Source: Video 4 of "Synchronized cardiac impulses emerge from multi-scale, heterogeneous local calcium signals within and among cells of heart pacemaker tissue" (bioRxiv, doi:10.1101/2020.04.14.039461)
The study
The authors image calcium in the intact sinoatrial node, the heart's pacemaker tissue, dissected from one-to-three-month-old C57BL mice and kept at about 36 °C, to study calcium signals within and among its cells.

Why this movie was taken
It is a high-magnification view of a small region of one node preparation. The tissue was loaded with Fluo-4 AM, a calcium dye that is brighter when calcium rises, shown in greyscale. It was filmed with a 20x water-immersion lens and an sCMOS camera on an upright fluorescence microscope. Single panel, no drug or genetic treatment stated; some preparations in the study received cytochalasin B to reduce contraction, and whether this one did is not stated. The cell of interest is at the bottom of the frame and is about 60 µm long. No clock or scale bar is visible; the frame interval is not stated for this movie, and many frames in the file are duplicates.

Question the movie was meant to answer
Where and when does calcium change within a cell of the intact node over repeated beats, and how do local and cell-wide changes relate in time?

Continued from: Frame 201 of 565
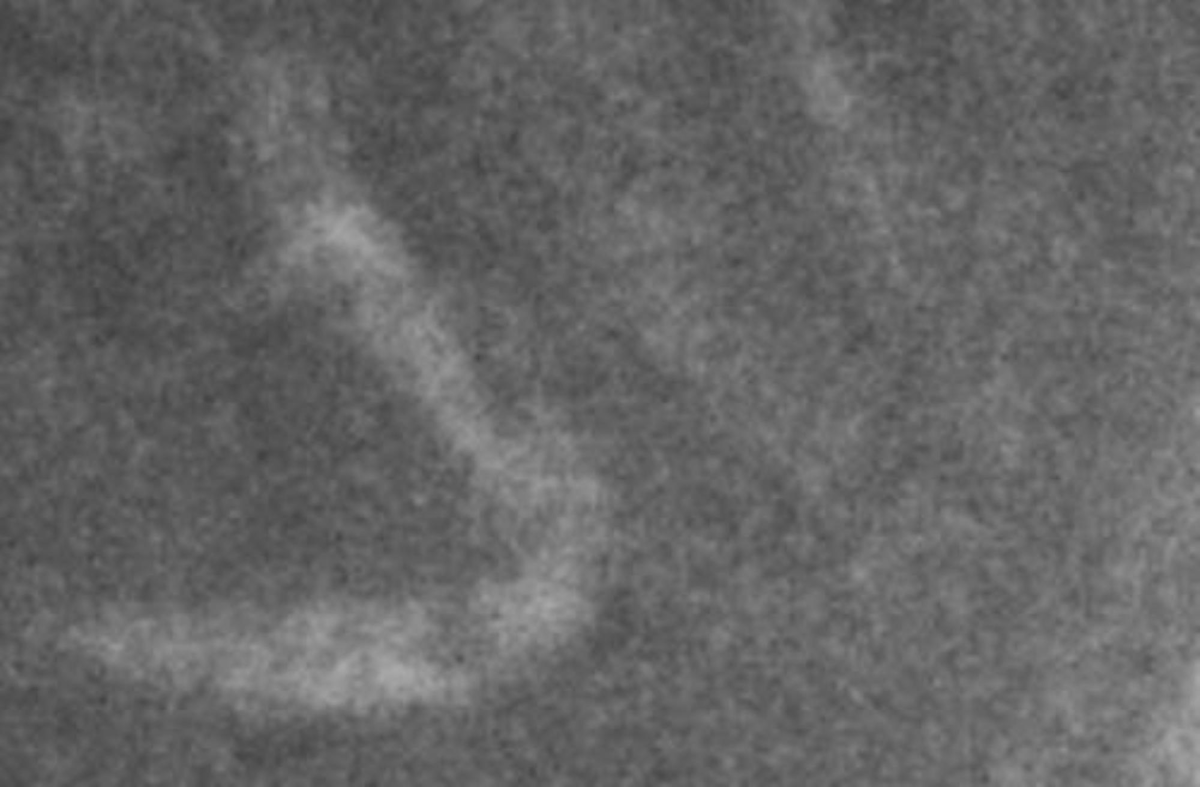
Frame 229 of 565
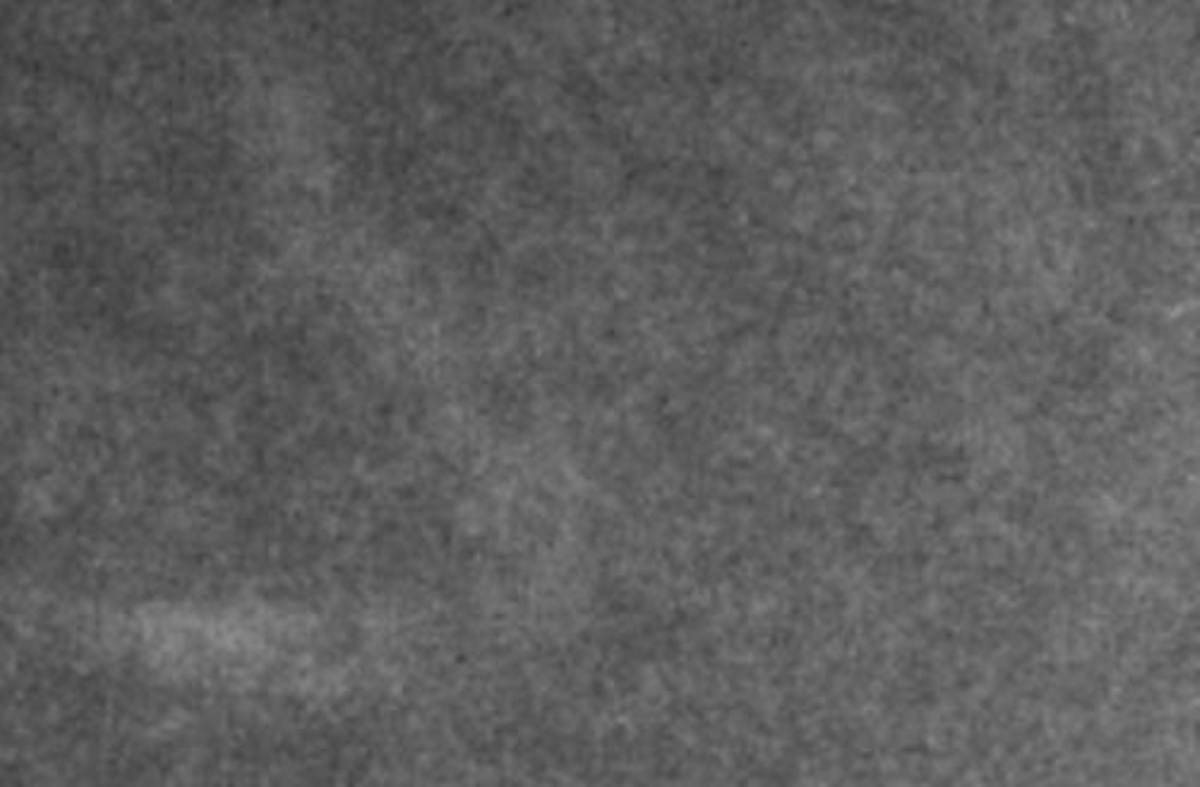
The third shared transient peaks and clears, most likely as L-type entry and ryanodine-receptor release shut down and SERCA and the exchanger take over. The long neighbour, the distant thin cell and the broader, fainter cells strengthen together, followed by the short process off the bend, then fade over several steps, supporting an action potential across the network.

Where release came just before the beat, the beat adds little. The bend-side half of the cell of interest does not rise above its earlier level and dims while the neighbour is still bright. Its far half, quieter beforehand, at least doubles its signal and is again the last to clear, so the late rise I allowed for does follow, but only there. The stretch of neighbour its wave had just reached peaks nearly 30% below the first two beats, and the thin cell's pre-releasing top is lower as well. A high starting level would hide the gain but not lower the peak, so partly spent stores or unrecovered ryanodine receptors are the likelier explanation. Slow uptake or dye content could still contribute to the far end's late clearance.

The site at the bend's base weakens as the bend just above fills, further evidence that it belongs to the cell of interest.

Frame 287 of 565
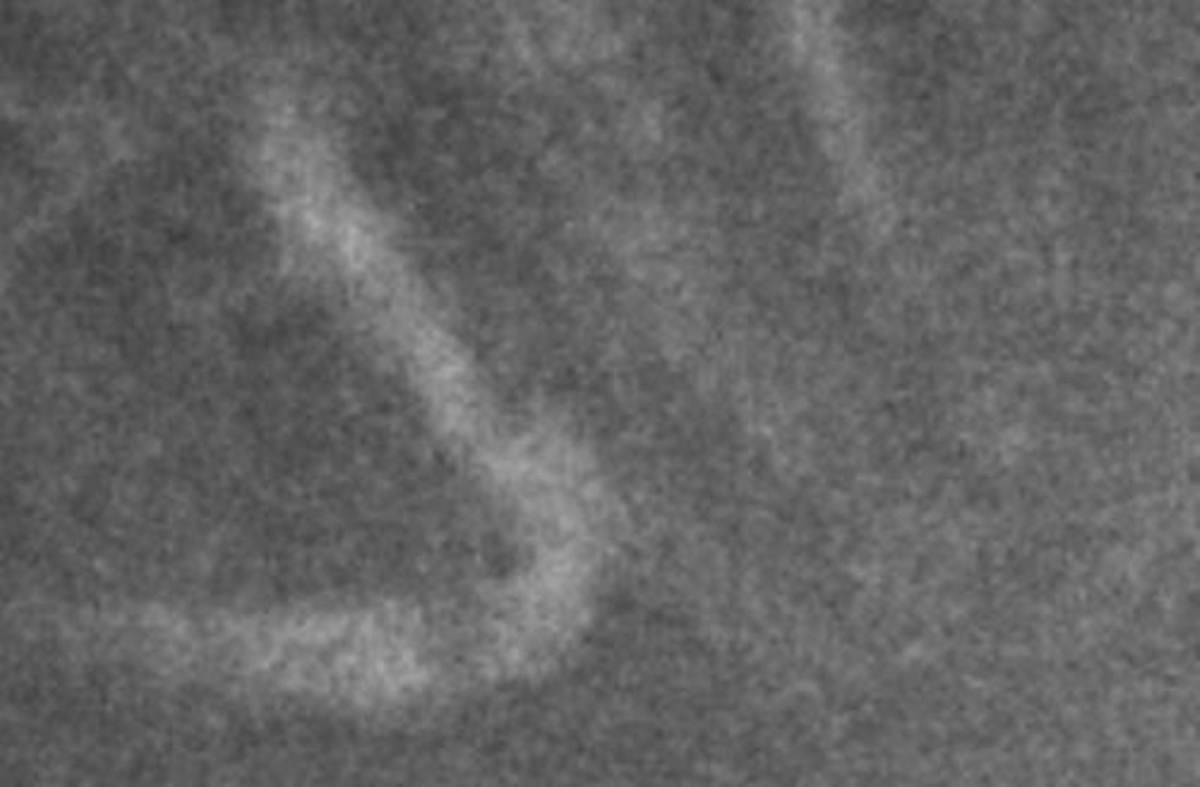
A fourth cycle of local release now runs into another shared transient, most likely an action potential. The cell of interest clears its last beat until only a compact spot remains at its far end. New sites then light nearer its middle, followed by a separate strong one at the bend's base. These enlarge and join into one curved band as ryanodine receptor clusters probably recruit one another from both sides.

That band rounds the bend's base while the neighbour above stays dark, supporting the base as part of the cell of interest. The cell of interest clearly releases first this time. The long neighbour joins late: a weak patch at its distant tip moves inward, then a brighter stretch lights farther along a few frames before the beat. Its release therefore starts at a different place and at a different point in the cycle than last time.

The long neighbour, distant thin cell and broader, fainter cells then brighten along their lengths together, with the bend no later than the rest, while the joined stretch near the bend's base partly dims, probably because its stores were already spent. Build-up again precedes the beat, which fits exchanger current aiding depolarization but does not show that this cell triggered it. The opposite-corner tissue completed another separate transient during this build-up, and is dark as the shared one begins.

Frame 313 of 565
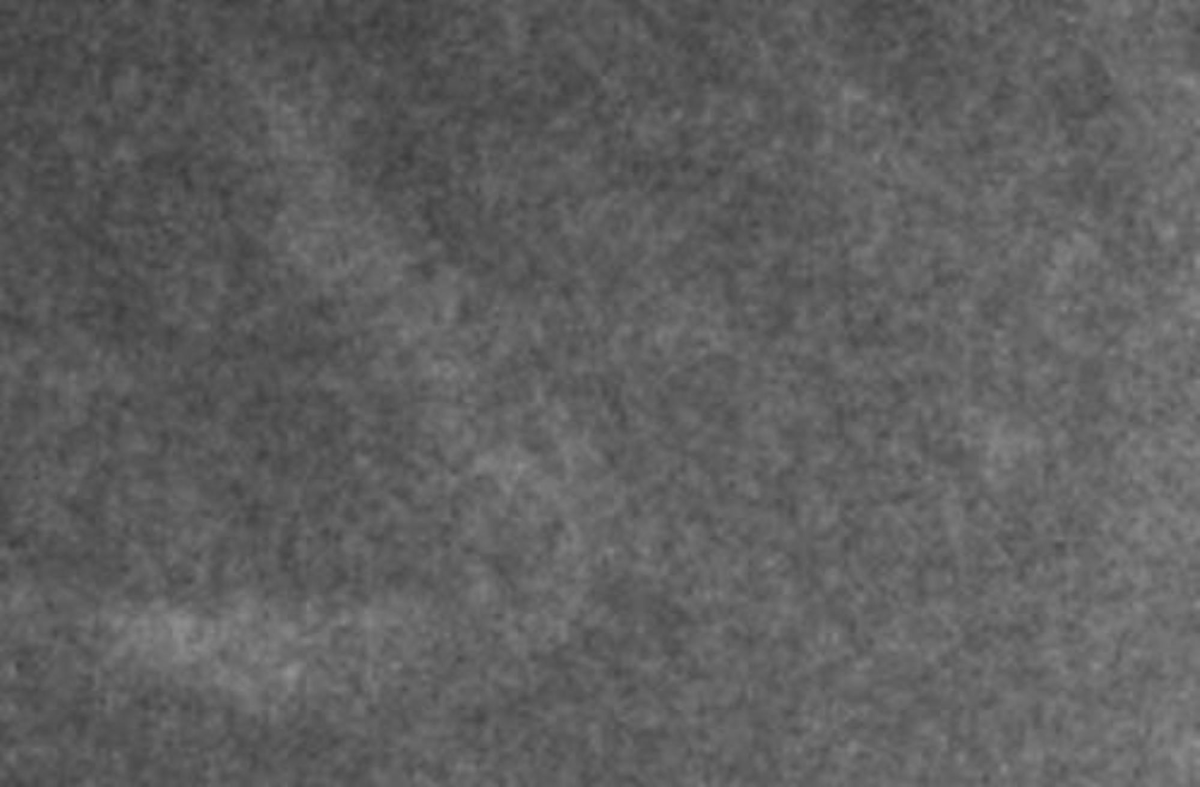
The fourth shared transient peaks and is cleared, as L-type entry and ryanodine-receptor release probably shut down and SERCA and the exchanger take over. The long neighbour, distant thin cell and broader, fainter cells strengthen first, with the short process off the bend most distinct slightly later; all then fade toward background.

The cell of interest changes more in distribution than in overall level. Its brightest region shifts from the bend-side half toward the far end, which fills in while the stretch that released before the beat weakens. That is the order expected if pre-beat release had partly spent stores on the bend side, leaving more for the action potential to release at the far end. The bend's base also dims while the neighbour just above stays bright.

The far end is the last to clear for a fourth time, so this is a stable regional property, though slower uptake or dye content may add to it. A compact spot in the lower neighbour outlasts its surroundings, then fades without a clear rise, favouring slow local clearance over new release.

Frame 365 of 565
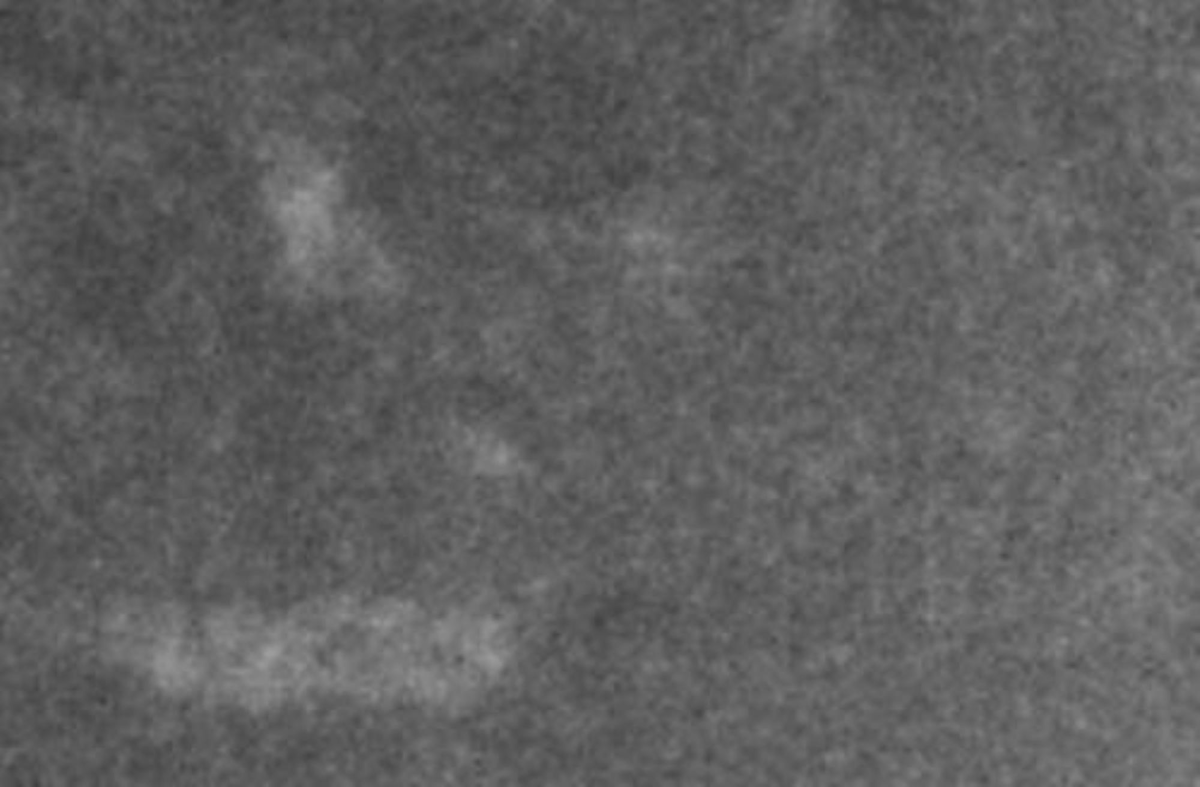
The cell of interest now gives its clearest calcium wave so far, nearly filling its length without evidence of a shared action potential. After the last transient clears almost to background, a faint site near its middle becomes a strong compact release. This expands both ways, at first faster toward the bend, where the front covers about 15 µm at some 0.6 µm per frame, while the far end lights separately; the gap between them then closes. Ryanodine receptor clusters probably recruit one another outward and meet the second release, so broad Fluo-4 within one cell need not mean that it has fired.

The long neighbour begins slightly earlier, again near its distant end, and its release travels about 11 µm inward as a slower wave, but most of that cell stays dark. A small spot in its lower part brightens later, near the one that outlasted the previous beat. Its return suggests an active release site, so late release may have contributed to that slow fade. One of the broader, fainter cells gains a local patch, and the distant thin cell just begins to brighten. Several cells are therefore releasing independently or in loose coordination before any common transient appears.

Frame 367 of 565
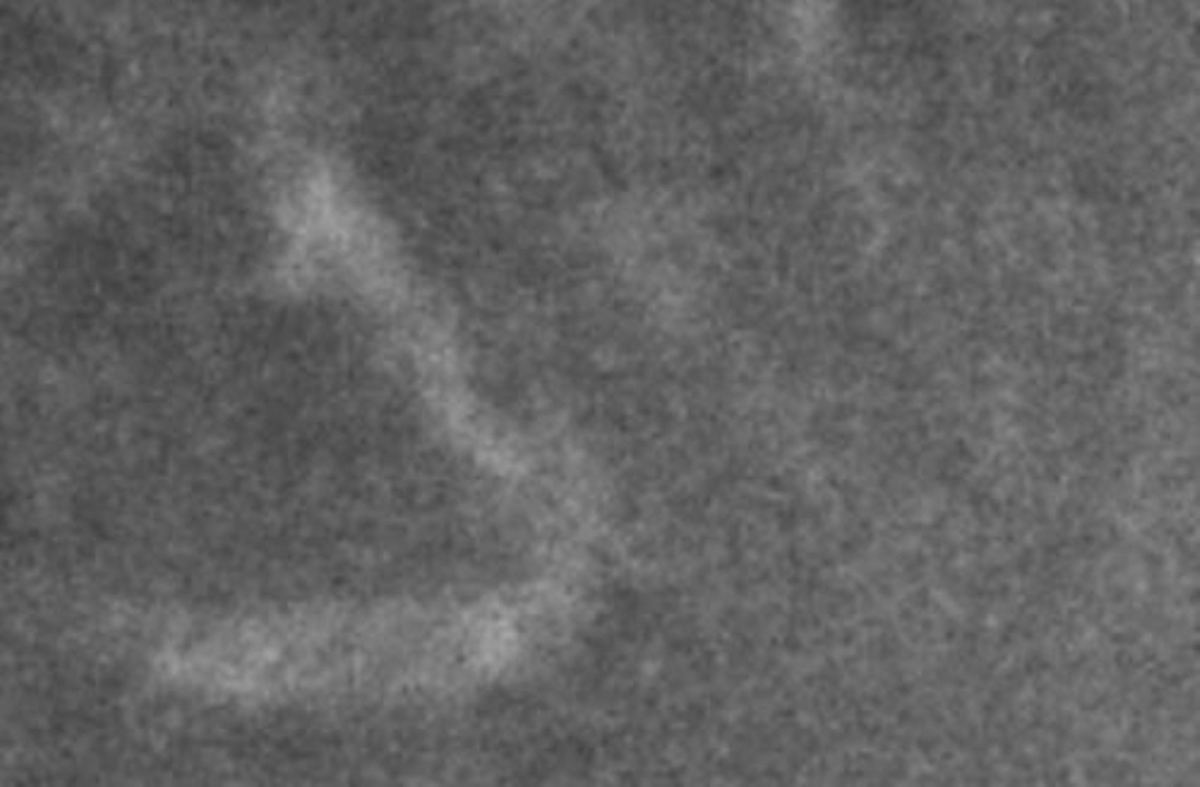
A fifth shared transient, most likely another action potential, now overtakes local release. The long neighbour's lower spot and its upper wave are first bridged as the stretch between them begins to fill; one step later Fluo-4 runs along the whole cell and into the bend. The first step alone could be two local waves converging. However, the distant thin cell strengthens and lengthens at the same time as the full rise, and the bend gains in step with the rest of the neighbour. Both favour electrical excitation opening L-type channels in all of them.

The wave in the cell of interest has stopped short of the bend's base this time. The base, quiet until now, lights with the bend, and the border disappears in the continuous signal.

The rest of the cell of interest adds little so far, keeping bright spots near both ends. Having just released calcium along most of its length, it probably has less stored calcium or fewer recovered ryanodine receptors available, though a later rise remains possible.

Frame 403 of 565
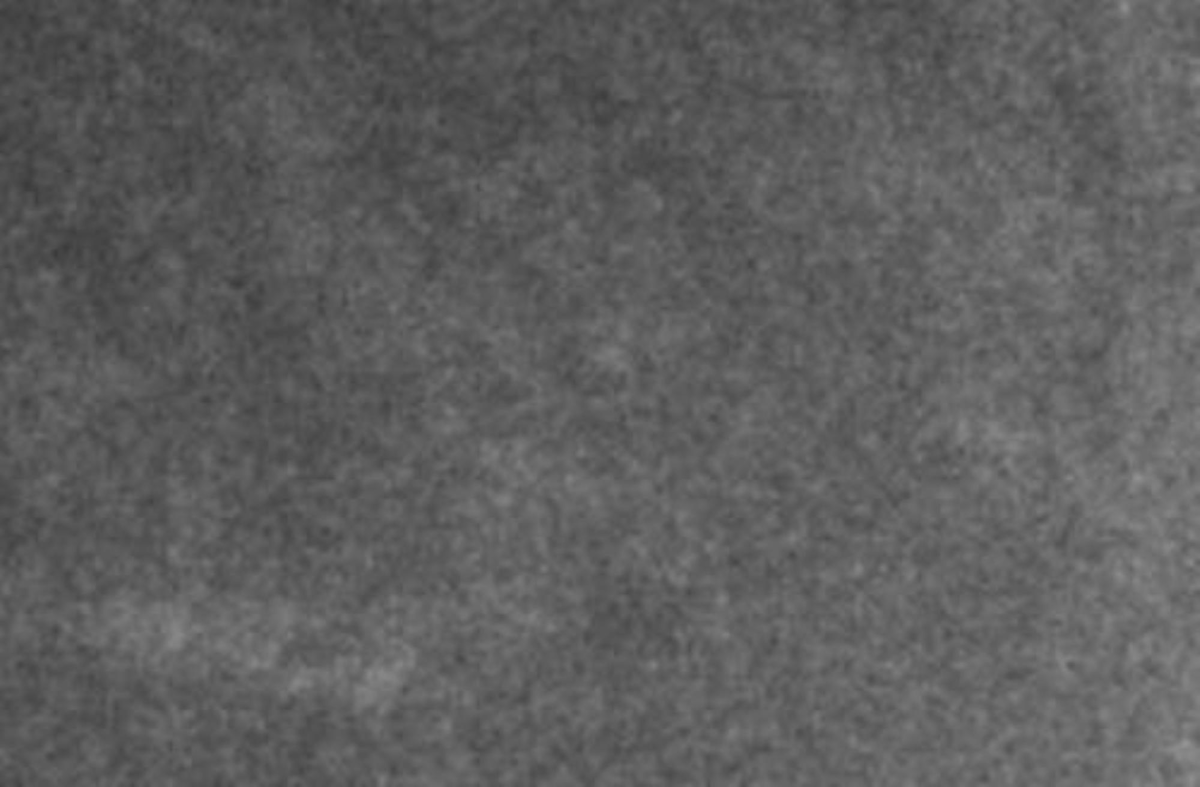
The fifth shared transient peaks and clears, probably as L-type entry and ryanodine-receptor release shut down while SERCA and the exchanger remove calcium. The long neighbour, distant thin cell, broader, fainter cells and short process off the bend strengthen together, then fade over more steps than they took to rise, supporting an action potential across the network.

The cell of interest responds unevenly again. Its bend-side half hardly gains and dims while the neighbour is bright, whereas its far half about doubles and sharpens later. Its preceding wave had probably spent stores most on the bend side, leaving more to release at the far end.

The bend's base this time brightens and clears with the bend, with a dimmer stretch separating it from the rest of the cell of interest. The wave had stopped just short of it, and it now reaches its highest peak so far, well above the previous three beats, each of which followed a wave into the base. So the same region gives a large or a small transient depending on whether it has just released, which supports local depletion or refractoriness. Which cell owns the base stays open, since overlapping cells could also contribute.

The far end is last to clear for a fifth time. A small patch nearer the middle also remains, either residual calcium or early new release.

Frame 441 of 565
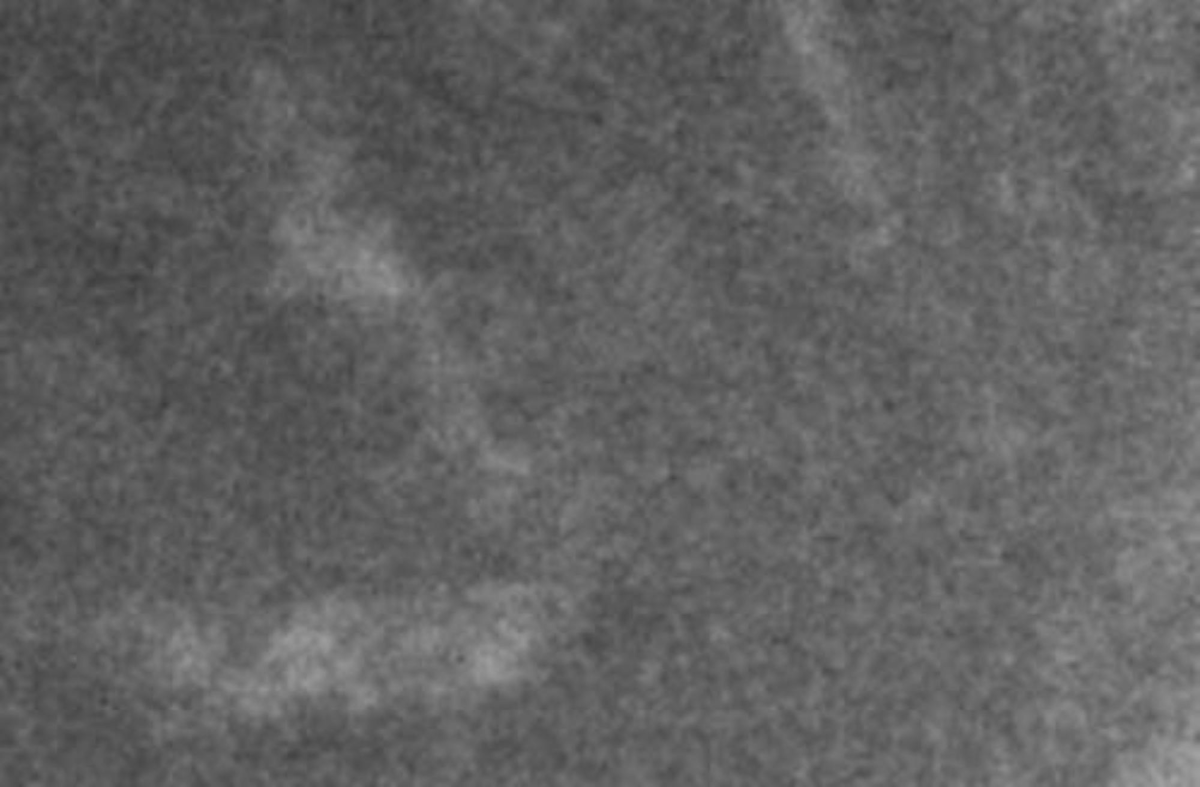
The cell of interest begins its sixth cycle of local release before it has fully cleared the fifth transient. The small patch near its middle, left open last time, strengthens and enlarges while the far end is still fading, so it was early new release. The far end then relights as a compact spot, direct evidence that it can release on its own. The middle site splits and its leading edge moves stepwise toward the bend, dimming behind, and the gaps partly fill: a wave probably passed on by successive ryanodine receptor clusters.

The long neighbour stays mostly dark until a faint site appears about 25 µm nearer the bend than where its earlier waves began, so its release has no single favoured origin. Within a few frames most of its length brightens together, about a frame behind the distant thin cell, probably the sixth action potential. That jump contrasts with the roughly thirty frames the wave took to cover part of one cell.

Tissue in the opposite corner started a transient about a dozen frames earlier. It has been firing at its own pace, once every 40 to 50 frames, sometimes before and sometimes after the shared beat, so it probably does not trigger these cells.

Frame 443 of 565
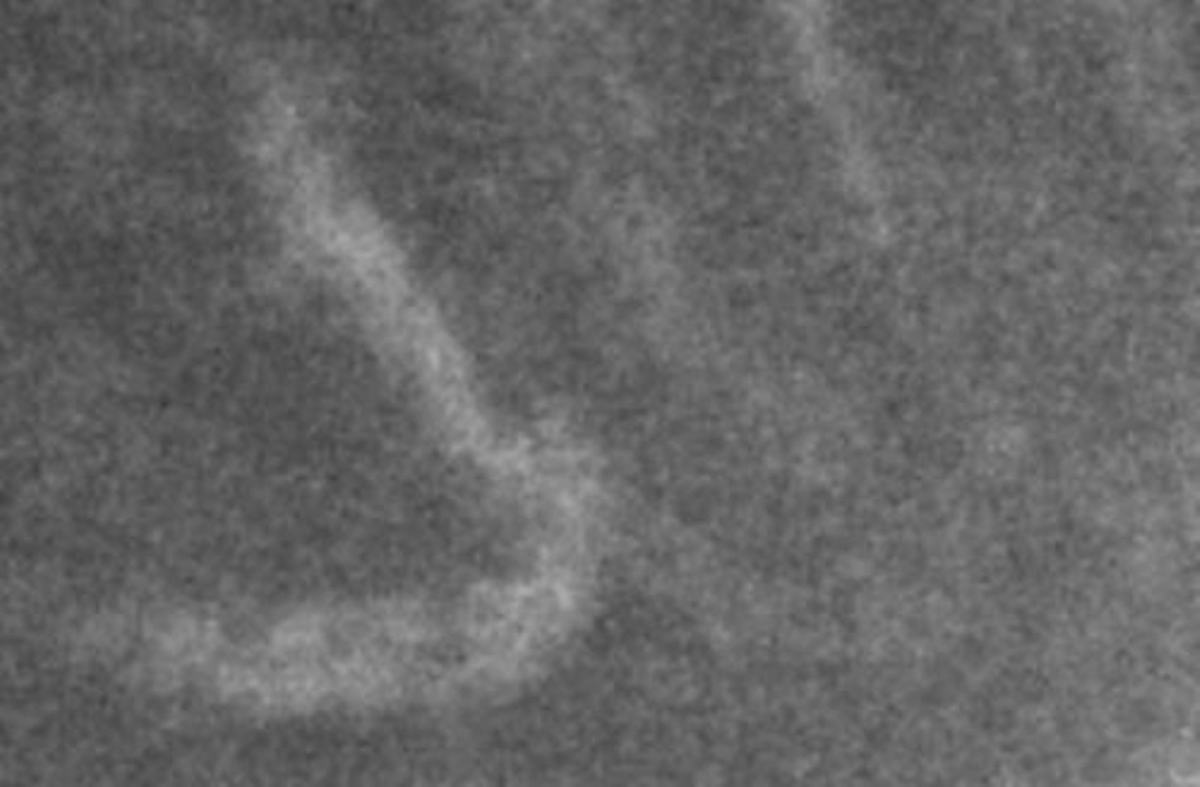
The sixth shared transient now develops, most likely as an action potential opens L-type channels and recruits ryanodine receptors throughout the long neighbour. Fluo-4 strengthens along that cell and the bend together over two steps, and the stretches beyond its early release site catch up with it, as in an earlier beat. The distant thin cell, already raised, is about a frame ahead, the broader, fainter cells rise with the neighbour, and the short process off the bend comes last. The same order has recurred in earlier beats, so excitation may reach this group from the thin cell's side and not from the cell of interest, although differences in calcium release could also set such small delays.

The cell of interest mainly evens out: its separate spots blend, and the signal at the bend's base runs into the bend. Its earlier wave probably left less calcium to release, and diffusion would blur the spots.

The tissue in the opposite corner already dims while these cells rise. It started and is ending earlier, as expected of a separate rhythm that only happens to overlap this beat.

